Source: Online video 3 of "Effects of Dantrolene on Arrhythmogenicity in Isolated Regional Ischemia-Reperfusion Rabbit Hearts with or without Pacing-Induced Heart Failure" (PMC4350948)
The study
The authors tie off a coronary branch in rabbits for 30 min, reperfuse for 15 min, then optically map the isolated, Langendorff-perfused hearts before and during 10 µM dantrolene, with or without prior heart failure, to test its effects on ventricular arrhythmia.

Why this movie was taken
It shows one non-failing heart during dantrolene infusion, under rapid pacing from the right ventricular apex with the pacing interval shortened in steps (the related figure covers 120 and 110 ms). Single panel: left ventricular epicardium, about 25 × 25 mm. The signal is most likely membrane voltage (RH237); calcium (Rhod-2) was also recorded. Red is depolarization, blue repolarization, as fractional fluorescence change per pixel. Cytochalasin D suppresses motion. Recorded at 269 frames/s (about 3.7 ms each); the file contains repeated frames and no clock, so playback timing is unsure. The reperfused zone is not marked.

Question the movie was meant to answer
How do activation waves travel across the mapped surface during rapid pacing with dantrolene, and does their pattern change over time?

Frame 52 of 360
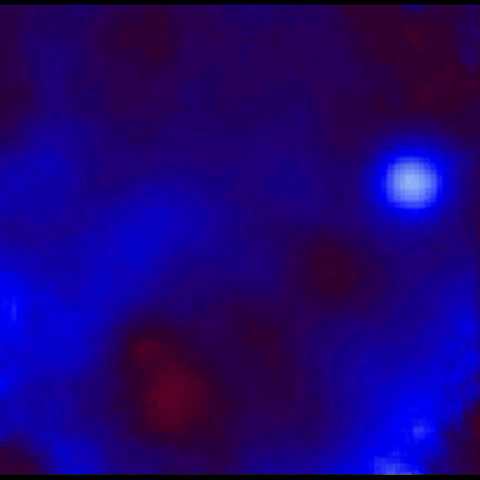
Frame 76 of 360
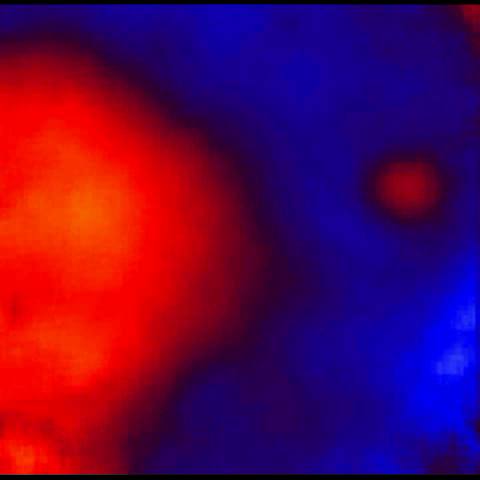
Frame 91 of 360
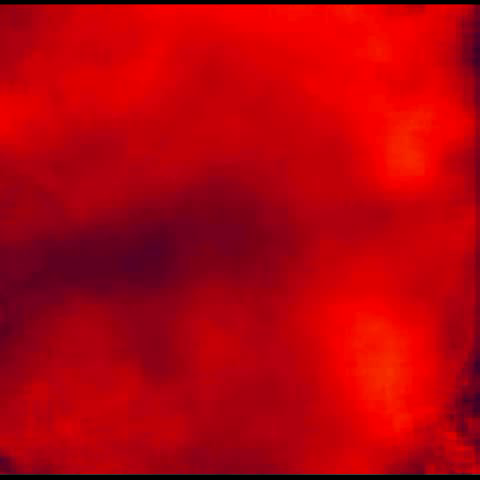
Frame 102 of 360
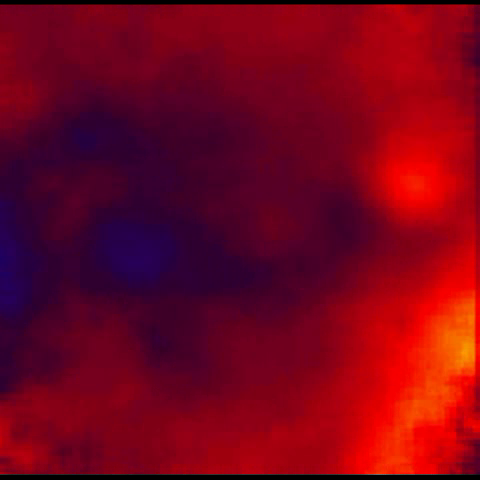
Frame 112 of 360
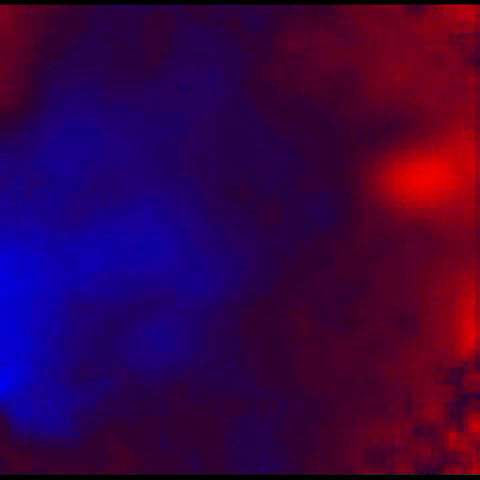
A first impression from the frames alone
One fixed patch predicts block, detour and re-entry from the first beat. Seen: the patch that stays depolarized after beat 1 (41-52) has nearly the outline of the pocket that fires late on beat 3 (154-175). Beat 3 stops near that border (133-144), beat 4 blocks there and reaches the pocket late (189-215), and beat 5 splits around it (236-256) before excitation returns through it. Known: steep recovery gradients favour unidirectional block. Inference: a stable local difference in action potential duration or coupling, visible before the interval shortened, fixed the block site. The movie does not say whether ischemia-reperfusion created it.

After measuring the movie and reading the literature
Paced waves break at the reperfused zone's edge
In one recorded episode from one rabbit heart, a fast-paced wave stalled at the edge of the previously blood-starved zone, as the paper already shows; the slow-to-recover patch on the first beat marked the place only roughly, and one beat before the stall the two sides of the edge differed in recovery by only a few milliseconds.

What cannot be tested comes first. These movies contain one induction in this heart, paced from one side and seen only at the surface. Why the wave failed, and whether the first-beat patch predicts failure in general, is therefore untested.

The failure is real. On 2 of 2 earlier beats the wave crossed the lower region with little delay. On beat 3 it stopped at the upper and left edge, and the pocket behind fired a median 39 ms later than tissue just outside, in 8 of 8 edge sectors; 15 placements of the same border elsewhere gave under 2 ms. The pocket filled from the right, a detour. It was late again on beat 4, but the steep line had moved inward. In movie 4, the same heart, the pocket lagged on one wave and responded weakly on another, yet fired together with its surroundings after a pause. The barrier is functional.

The prediction is weaker than stated. Late signal on beats 1 and 3 looks alike (rho 0.91), but only 1 of 2 pre-block beats shows the patch, and it matches the late-firing pocket no better than beat 2's different late region does (0.44 against 0.47). Beat 3's patch is late mainly because it fired late.

A large recovery gradient on the preceding beat was not found: 2.5-8.4 ms across the edge, against 8-25 ms on beat 1. Action potentials inside the pocket were then shorter, not longer. At 80% recovery, inside tissue was expected to be at least as recovered as the conducting tissue outside in 6 of 8 sectors. Other measurements point the other way. The small step is real compared with shifted borders; inside recovery time at the 90% level was shorter than on the beat before in 7 of 8 sectors; and later recovery on beat 2 goes with later firing on beats 3 and 4 (rho 0.50, 0.70). Near-threshold refractoriness thus remains a serious rival. The wave also weakened towards the edge, which may be cause or consequence.

The paper answers what the reader left open. All six figures were viewed. Figure 6(c) marks the reperfused zone, and the pocket lies 83% inside my tracing of it. The authors report crowded isochrones at 120 ms, block on the border at 110 ms, re-entry, and an alternans line new at 110 ms. Their table shows slower conduction but equal action-potential duration in the zone. The same group later described block when a nodal line reached such a border.

The site and its meaning are published. The remainder is one measured recovery step from one episode, compatible with a published model of infarct borders.

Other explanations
1. Refractoriness near its threshold: a few ms of extra recovery delay plus the shortened interval tips the zone into block. For: the small positive step, the shorter 90% interval on beat 3 and the rho values above. Against: inside tissue was not clearly less recovered than outside tissue that conducted. About 35% as main trigger.

2. Stable locally longer APD (the reader's preferred cause). For: beat 1 core APD80 87 against ring 80 ms, beat 1 recovery step 8-25 ms. Against: absent on beat 2, pocket APD then shorter; the paper finds no IR/non-IR APD80 difference at 300-150 ms, though not tested at 110-120 ms. About 10%.

3. Discordant-alternans nodal line (authors, Figure 6(e)). For: a new line at 110 ms near the border, and beats 1 and 2 differ in recovery pattern. Against: the recovery step just before the block is small. May underlie rival 1; about 35%, overlapping.

4. Intramural block or wavefront geometry. For: deep 2:1 block recorded in ischaemic rabbit heart, curvature model. Untestable from one surface; about 20%, overlapping.

5. Display artefact. Mean-subtracted colour probably inflates the outline match between beats 1 and 3. Against it for the block: 8 of 8 sectors, 15 null borders all below 2 ms, and the authors' isochrones. Under 5% for the block.

6. Fixed scar. Against: conduction on beats 1 and 2 and after the pause. Under 3%.

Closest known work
Nearest: PMC4350948 (source; opened): same episode, border, block and re-entry, attributed to alternans and APD/ERP prolongation. Left as new: only the measured size of the beat 2 recovery step, n = 1 induction.

PMC8473906 (same group, failing IR hearts with hypothermia/rotigaptide; opened, passages read): block and VF when the second nodal line reaches the IR border, APD gradients of 50 and 58 ms at block sites. Same kind of event; differs in that I find a step of 2.5-8.4 ms on the beat before the first block (recovery time, not their APD-map measure, so not strictly comparable).

PMC4533242 (canine infarct border zone; opened, passages read): model with uniform refractoriness where wavefront curvature at a thickness change causes unidirectional block; cites experiments with little refractory difference. Same principle; chronic infarct, other species.

PMC1261529 (simulation; opened, passages read): wavebreak where APD restitution differs, concealed at normal rates. Close to the reader's mechanism; no tissue.

PMC4357036 (acute ischaemia, rabbit; opened, passages read): optical amplitude alternans with intramural 2:1 block. Differs: ischaemia, not reperfusion.

PMC6516663 (opened, passages read): alternans and VF onset; no relation seen between nodal lines and isochrones. Different question.

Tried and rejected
Beat 1 APD80 as predictor: rho -0.33, -0.56, -0.34 with activation on beats 3-5, the wrong sign. Beat 1 recovery time: weak, 0.26, 0.13, 0.18. Beat 2 recovery time does correlate (0.50, 0.70, 0.44), but beat 2 activation order does better (0.70, 0.84, 0.59); pixels are not independent, so these are descriptive. My first figure of 2 +/- 2 ms for the beat 2 step was too tidy: wider bands and other recovery levels give 2.5-8.4 ms. Diastolic interval taken to the pocket's own late activation was rejected as circular. The edge gradient per mm (2.5 against 2.2 elsewhere) did not discriminate. Lower-right edge, bright spot and beats 4-5 APD were not used for mechanism.

